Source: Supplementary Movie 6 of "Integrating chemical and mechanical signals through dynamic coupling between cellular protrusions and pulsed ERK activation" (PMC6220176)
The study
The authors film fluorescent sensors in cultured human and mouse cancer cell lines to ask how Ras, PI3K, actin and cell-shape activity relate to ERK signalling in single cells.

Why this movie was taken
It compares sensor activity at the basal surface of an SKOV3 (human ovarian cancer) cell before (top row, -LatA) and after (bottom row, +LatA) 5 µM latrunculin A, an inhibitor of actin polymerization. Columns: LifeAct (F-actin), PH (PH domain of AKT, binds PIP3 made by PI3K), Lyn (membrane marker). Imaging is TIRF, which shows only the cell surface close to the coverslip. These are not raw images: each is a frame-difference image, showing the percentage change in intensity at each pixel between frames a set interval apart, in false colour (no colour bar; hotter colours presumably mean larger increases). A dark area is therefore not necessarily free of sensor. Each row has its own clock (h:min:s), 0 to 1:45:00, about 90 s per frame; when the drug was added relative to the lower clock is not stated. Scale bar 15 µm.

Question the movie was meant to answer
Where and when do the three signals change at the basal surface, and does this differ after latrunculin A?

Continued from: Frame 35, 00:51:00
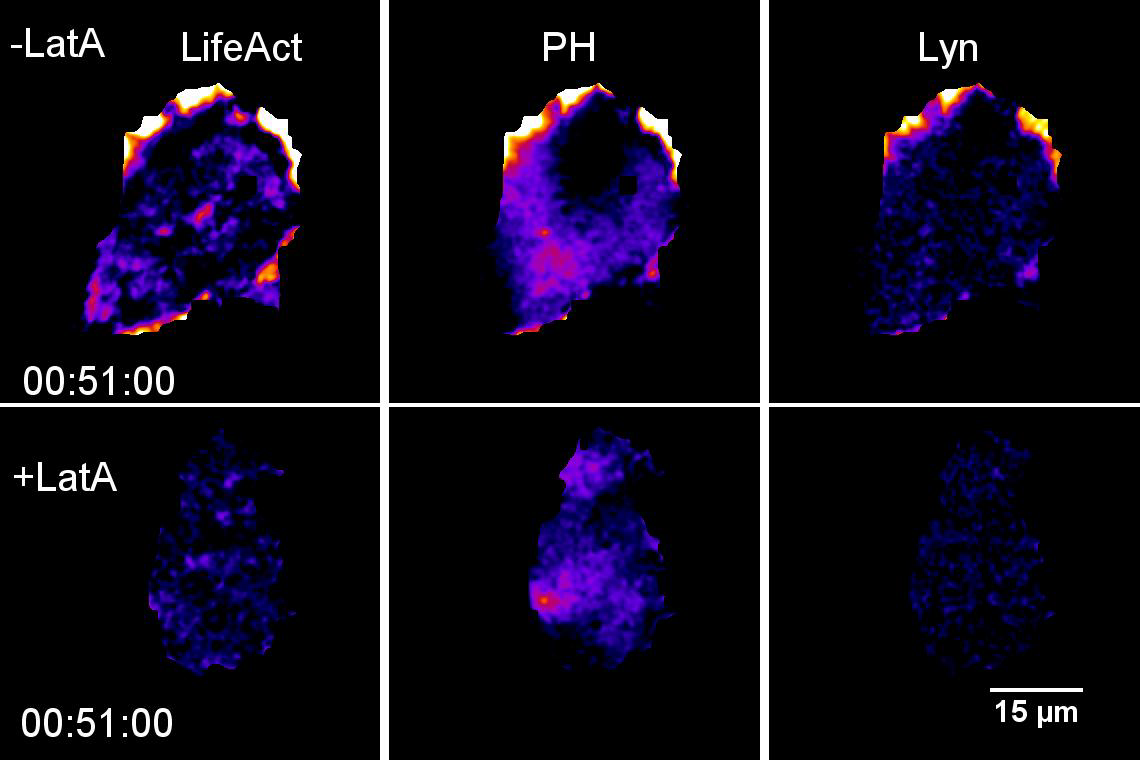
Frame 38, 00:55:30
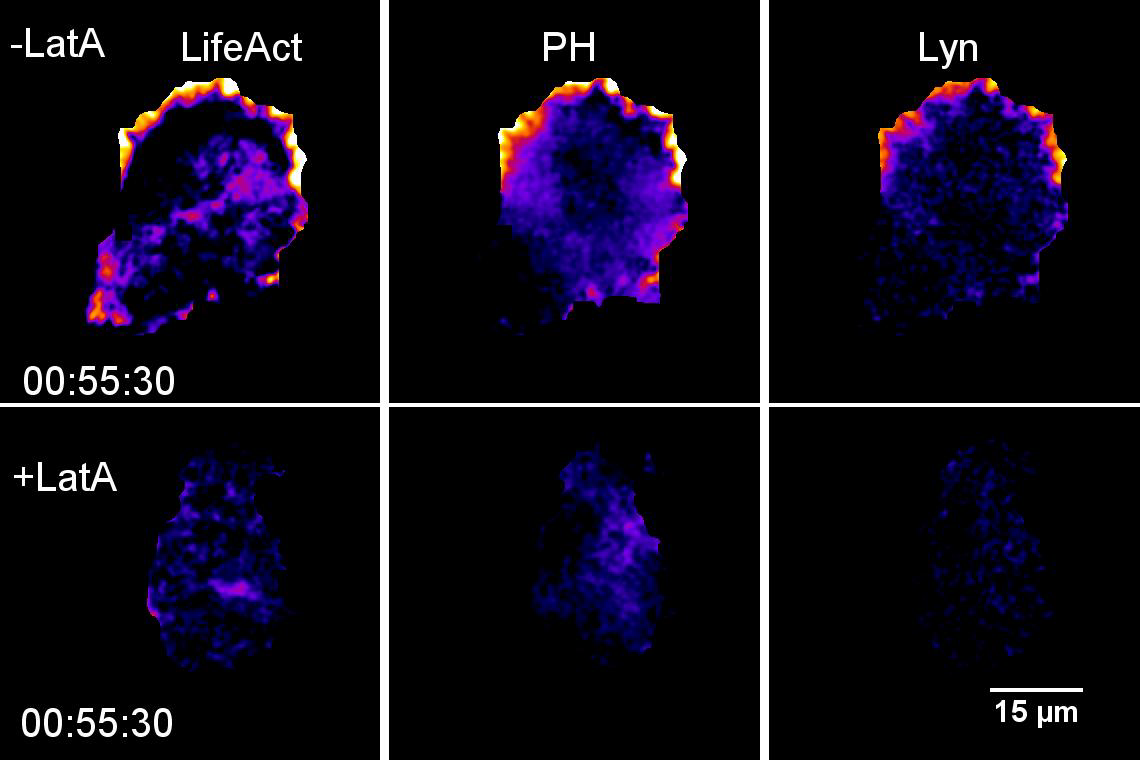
The latrunculin-treated cell completes a PI3K wave that crosses the main body. PH gain fades at the left-flank focus, spreads to the opposite flank and joins the lobe's gain there by 54 min, then survives mainly as a weak band on that side by 55.5 min. The wave therefore crossed from the left flank to the right, though the band that had reached that flank from the lobe may have triggered it. LifeAct rises slightly at the old focus and in a mid-body patch, probably a late response by residual actin; Lyn's faint gain leaves little room for new contact.

Before drug, the PH crescent abandons the lower-left body by 54 min, persists along both flanks and weakens by 55.5 min. The abandoned tail gains LifeAct without PH, as in rear bundling or contraction. LifeAct also strengthens in a diagonal mid-cell band, partly overlapping PH on the right, so lag alone does not explain it. The split leading rim rejoins, with all three signals, into one broad protruding front. LifeAct shows no gain just behind it, perhaps because filaments disassemble there as the edge advances.

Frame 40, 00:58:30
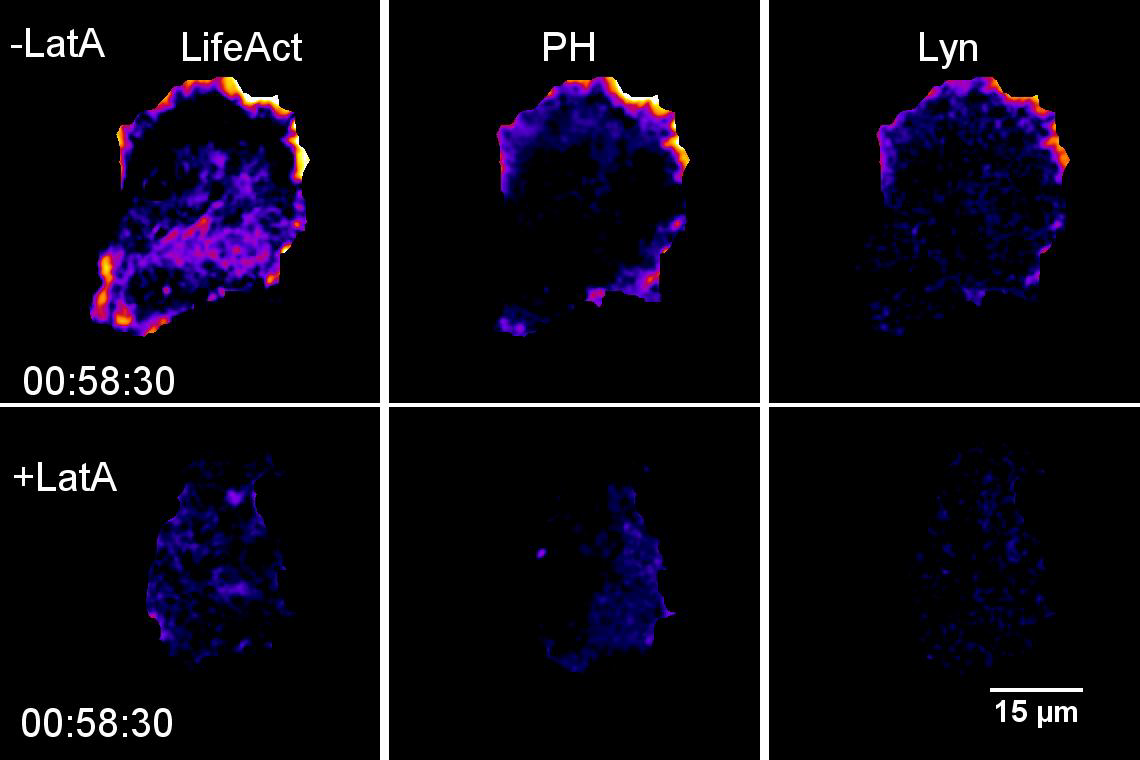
Before drug, the cell shuts off its interior PI3K surge while actin builds in the membrane it has just left. PH gain disappears from most of the base between 55.5 and 58.5 min, persisting mainly at the leading rim and lower-right corner. LifeAct meanwhile brightens in a broad band through the lower mid-body, where PH was rising at 55.5 min and Lyn stays low. This could be actin assembling after PIP3, or filaments recovering from a loss while PIP3 climbed; images that show only gains cannot separate the two. All three signals weaken on the left shoulder but stay strong at the upper right, so protrusion is becoming biased to that side. The tail gains a small PH focus at its tip, exceeding Lyn, amid continuing LifeAct gain.

In the latrunculin-treated cell, the wave nearly dies out by 57 min, leaving a weak patch on the right flank, then faint PH gain extends from it across the lower right body by 58.5 min. This is either the same wave turning downward or weak reactivation of partly recovered membrane, and it is too faint to call a new round. LifeAct and Lyn show no clear rise.

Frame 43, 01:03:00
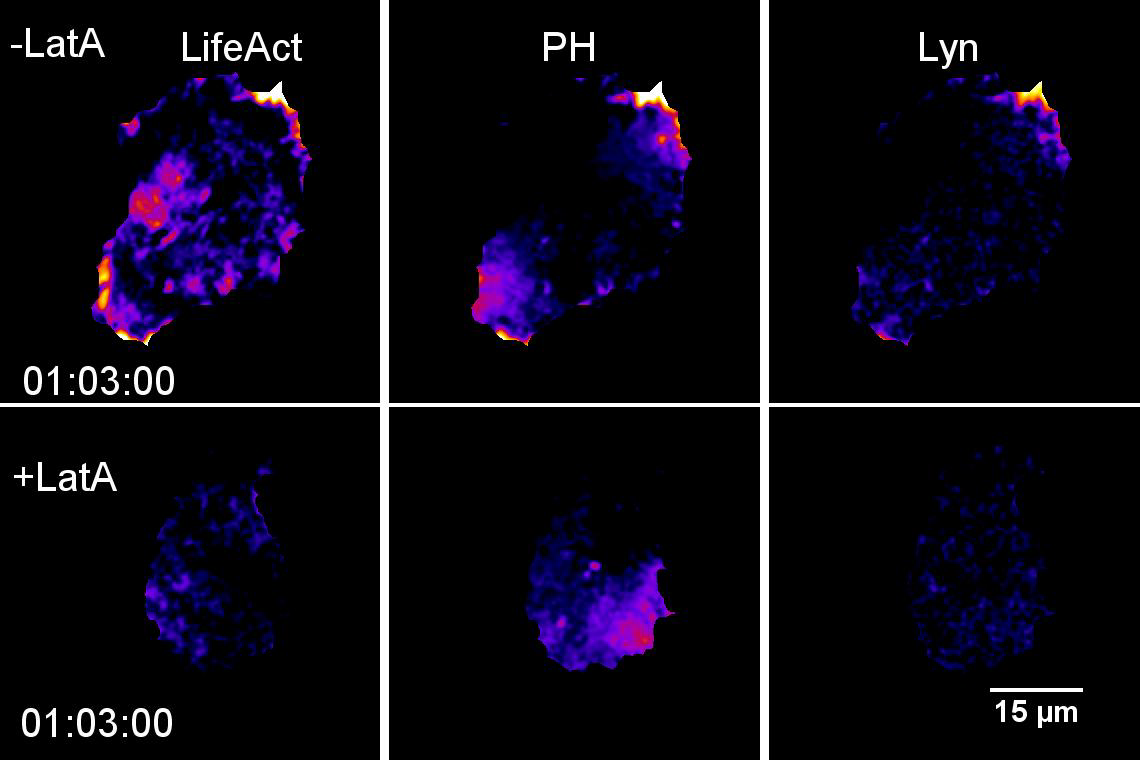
The latrunculin-treated cell launches another full PI3K round, so the faint PH gain at 58.5 min was its beginning. PH strengthens at the lower right by 60 min, then spreads leftward across the lower base by 61.5 min, with only weak gain up the left flank by 63 min and none in the lobe. The last wave ran the opposite way, so no fixed site paces the rhythm; whichever membrane recovers first probably fires. LifeAct shows almost no gain where PH rises most, and Lyn gains only faintly in the lower base, so new filaments do not explain it and closer contact could explain little.

Before drug, PI3K activity splits between opposite ends of the cell. Advance stops along the top and left shoulder and narrows to the upper-right corner, backed by a PH zone. The tail's PH focus expands to fill it, far above Lyn, and its tip gains all three signals from 61.5 min, so retraction is probably giving way to local re-extension. The tail's LifeAct gain came before this PH surge, so actin does not always lag PIP3. Mid-body LifeAct gain shifts to the left flank without PH.

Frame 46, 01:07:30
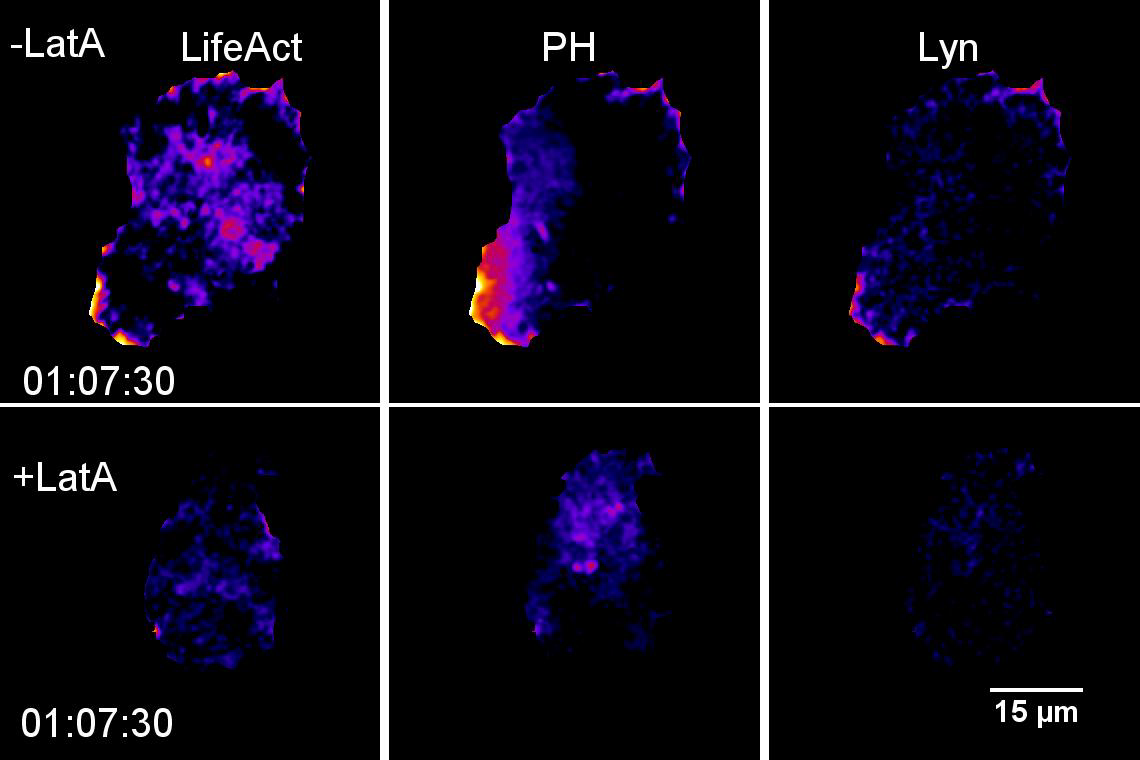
In the latrunculin-treated cell, the PI3K wave circles the base and finally reaches the lobe. PH gain fades at the lower right by 64.5–66 min as it climbs the left flank, then fills the upper body and enters the lobe by 67.5 min. This continuous path suggests that activity passed into the lobe from below, so the lobe can follow the main body as well as fire separately. LifeAct rises only faintly in the middle and lower body, mostly behind the wave, and Lyn stays low.

Before drug, new PI3K activity shifts to the old tail. PH gain intensifies there and spreads up the left flank to the upper left by 67.5 min, while the upper-right zone shrinks to a thin rim. LifeAct and Lyn rise mainly along the tail's margin, which is probably re-extending, so the cell gains a second active end. Polarity does not reverse: in the raw recording of this cell the upper end still holds about twice the tail's PH signal, a standing level that difference images hide. LifeAct shows little gain beneath the tail's PH surge, and its left-flank gain moves toward the mid-body as PH arrives, so the two rise largely out of phase.

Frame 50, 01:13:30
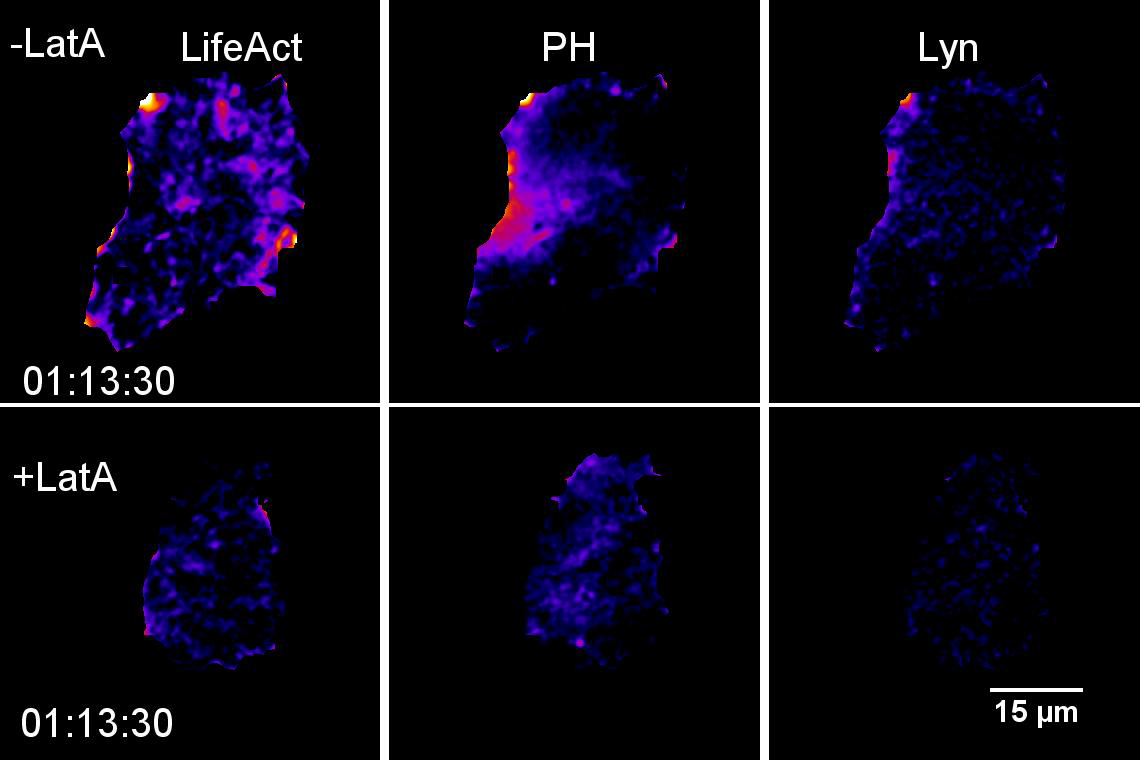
Before drug, the PI3K wave leaves the tail and travels up the left flank. PH gain in the tail weakens from 70.5 min and is nearly gone by 73.5 min, while it strengthens at the concave waist and spreads toward mid-body, far above Lyn. The upper-left corner, where PH was already rising at 67.5 min, gains all three signals strongly from 70.5 min, and the flank rim follows by 72 min. Protrusion has therefore probably moved to this side, with PIP3 leading. The tail still re-extends, but more slowly. LifeAct gain withdraws from mid-body as PH enters and moves to the right flank, where PH rises little, again largely out of phase.

In the latrunculin-treated cell, the wave fills the lobe by 70.5–72 min, then fades there while faint PH gain extends back down into the middle and lower body by 73.5 min. The lobe may be handing activity back to the base, roughly 12–13 min after the base's last start, perhaps beginning another round. LifeAct stays weak and Lyn low.

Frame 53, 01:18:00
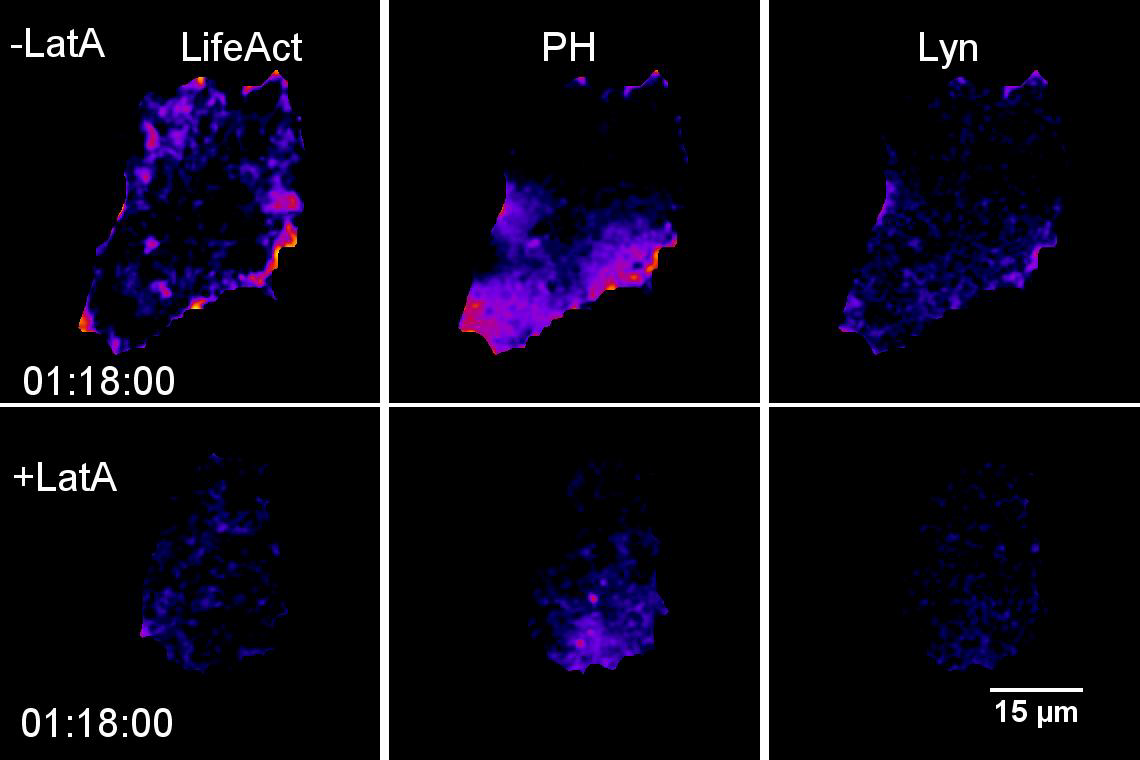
Before drug, the cell's tail enters a second PI3K surge. PH gain returns there by 75 min and fills it by 78 min, roughly 15 min after the last surge began, while the waist peaks near 75 min and fades. The flank between them gains little, so the tail probably fired separately once its membrane recovered. The lower-right margin activates in parallel, and the two zones join along the lower edge. Lyn rises modestly there, so some of the gain is spreading, but PH far exceeds it. The upper-left corner stops advancing. LifeAct then rises behind it, where PH has faded, consistent with lag; at the lower right, however, strong LifeAct gain came before most of the PH rise, so neither consistently leads.

In the latrunculin-treated cell, the faint return at 72 min was indeed a new round. PH gain strengthens across the lower base by 75–76.5 min, then retreats from the left flank, as the lobe falls quiet. LifeAct stays weak and Lyn far below PH, so the 12–13 min rhythm persists locally without matching actin assembly.

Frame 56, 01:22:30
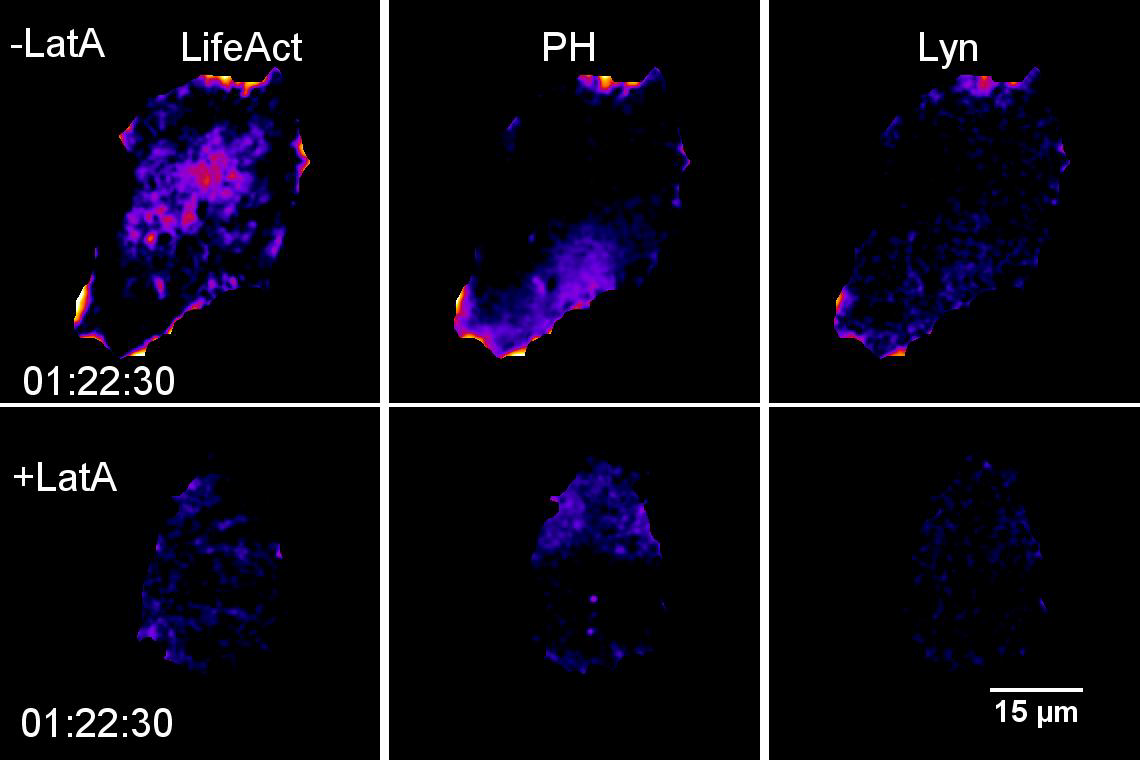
Before drug, the cell's second tail surge of PI3K activity gives way to protrusion and a delayed actin rise. PH gain joins tail and lower right into one strong band by 79.5 min, then fades at the lower-right margin and in the tail's interior, leaving a weaker patch between. As it fades, the tail's tip gains all three signals strongly, so PIP3 again probably precedes re-extension. The top margin also advances from about 81 min with no broad PH gain behind it, so protrusion does not need a fresh surge there; PIP3 may still support it, since the raw recording shows PH already highest at that end. LifeAct climbs sharply across mid-body by 82.5 min, partly where PH was rising around 73.5–75 min. That fits actin lagging by several minutes, or recovering from earlier loss.

In the latrunculin-treated cell, the wave climbs the right flank from 79.5 min and fills the lobe by 82.5 min while the lower base goes quiet. The previous wave took the left flank, so the route varies, but the lobe keeps its roughly 12–14 min interval. LifeAct stays weak and Lyn low.

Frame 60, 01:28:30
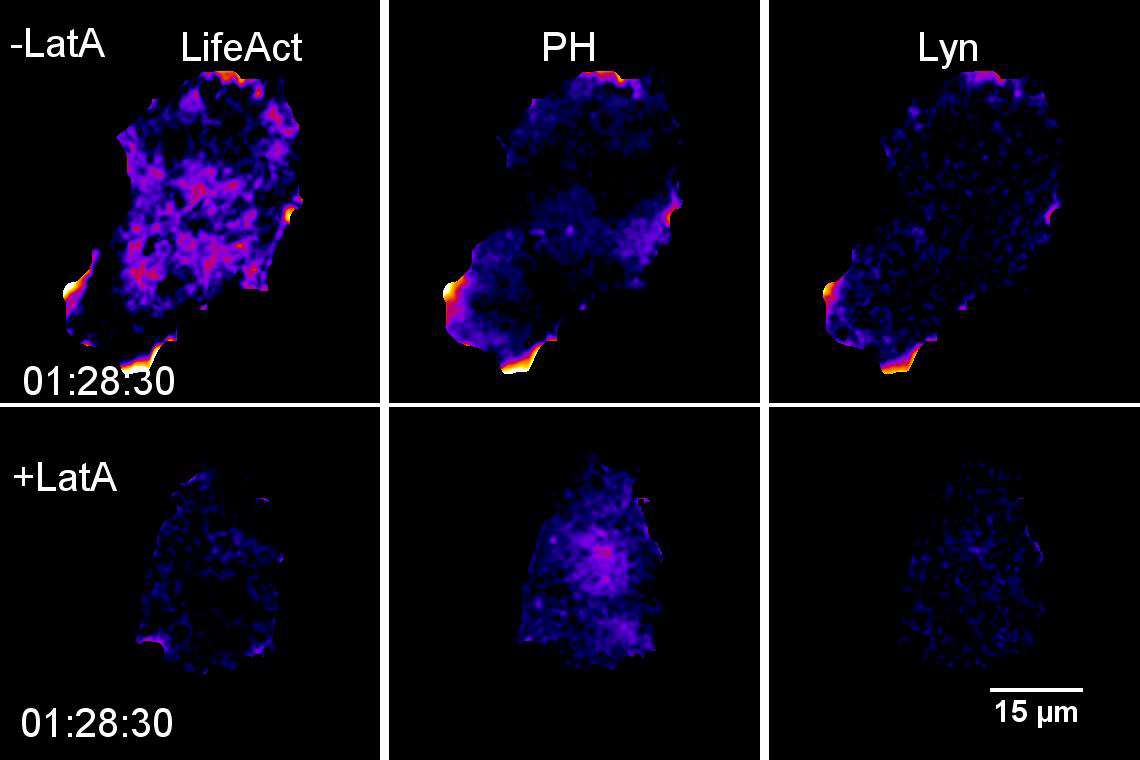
Before drug, the cell's tail turns into an active protruding end. Its left side and lower tip push outward with strong gains in all three signals, adding over 50 µm² within one comparison and continuing after the interior PH surge has faded. PIP3 may therefore help start this extension, while activity confined to the rim accompanies its continuation. LifeAct gain peaks in mid-body at about 84–85.5 min, then shifts into the lower body where PH had been rising at 79.5–82.5 min. Actin may be assembling after PIP3, or recovering after falling while PIP3 climbed; the gap of roughly 6 min is about the span each image compares, so it measures no precise lag. PI3K activity restarts on the right flank from 85.5 min, overlapping LifeAct gain there, and more faintly in the upper body from 87 min; low Lyn supports recruitment.

In the latrunculin-treated cell, the PI3K wave runs from lobe to main body. PH gain strengthens on the upper-left flank at 84 min, advances through the centre by 87 min and reaches the lower base by 88.5 min. The lobe can therefore pass activity downward as well as receive it, without a matching LifeAct rise and with little Lyn gain.

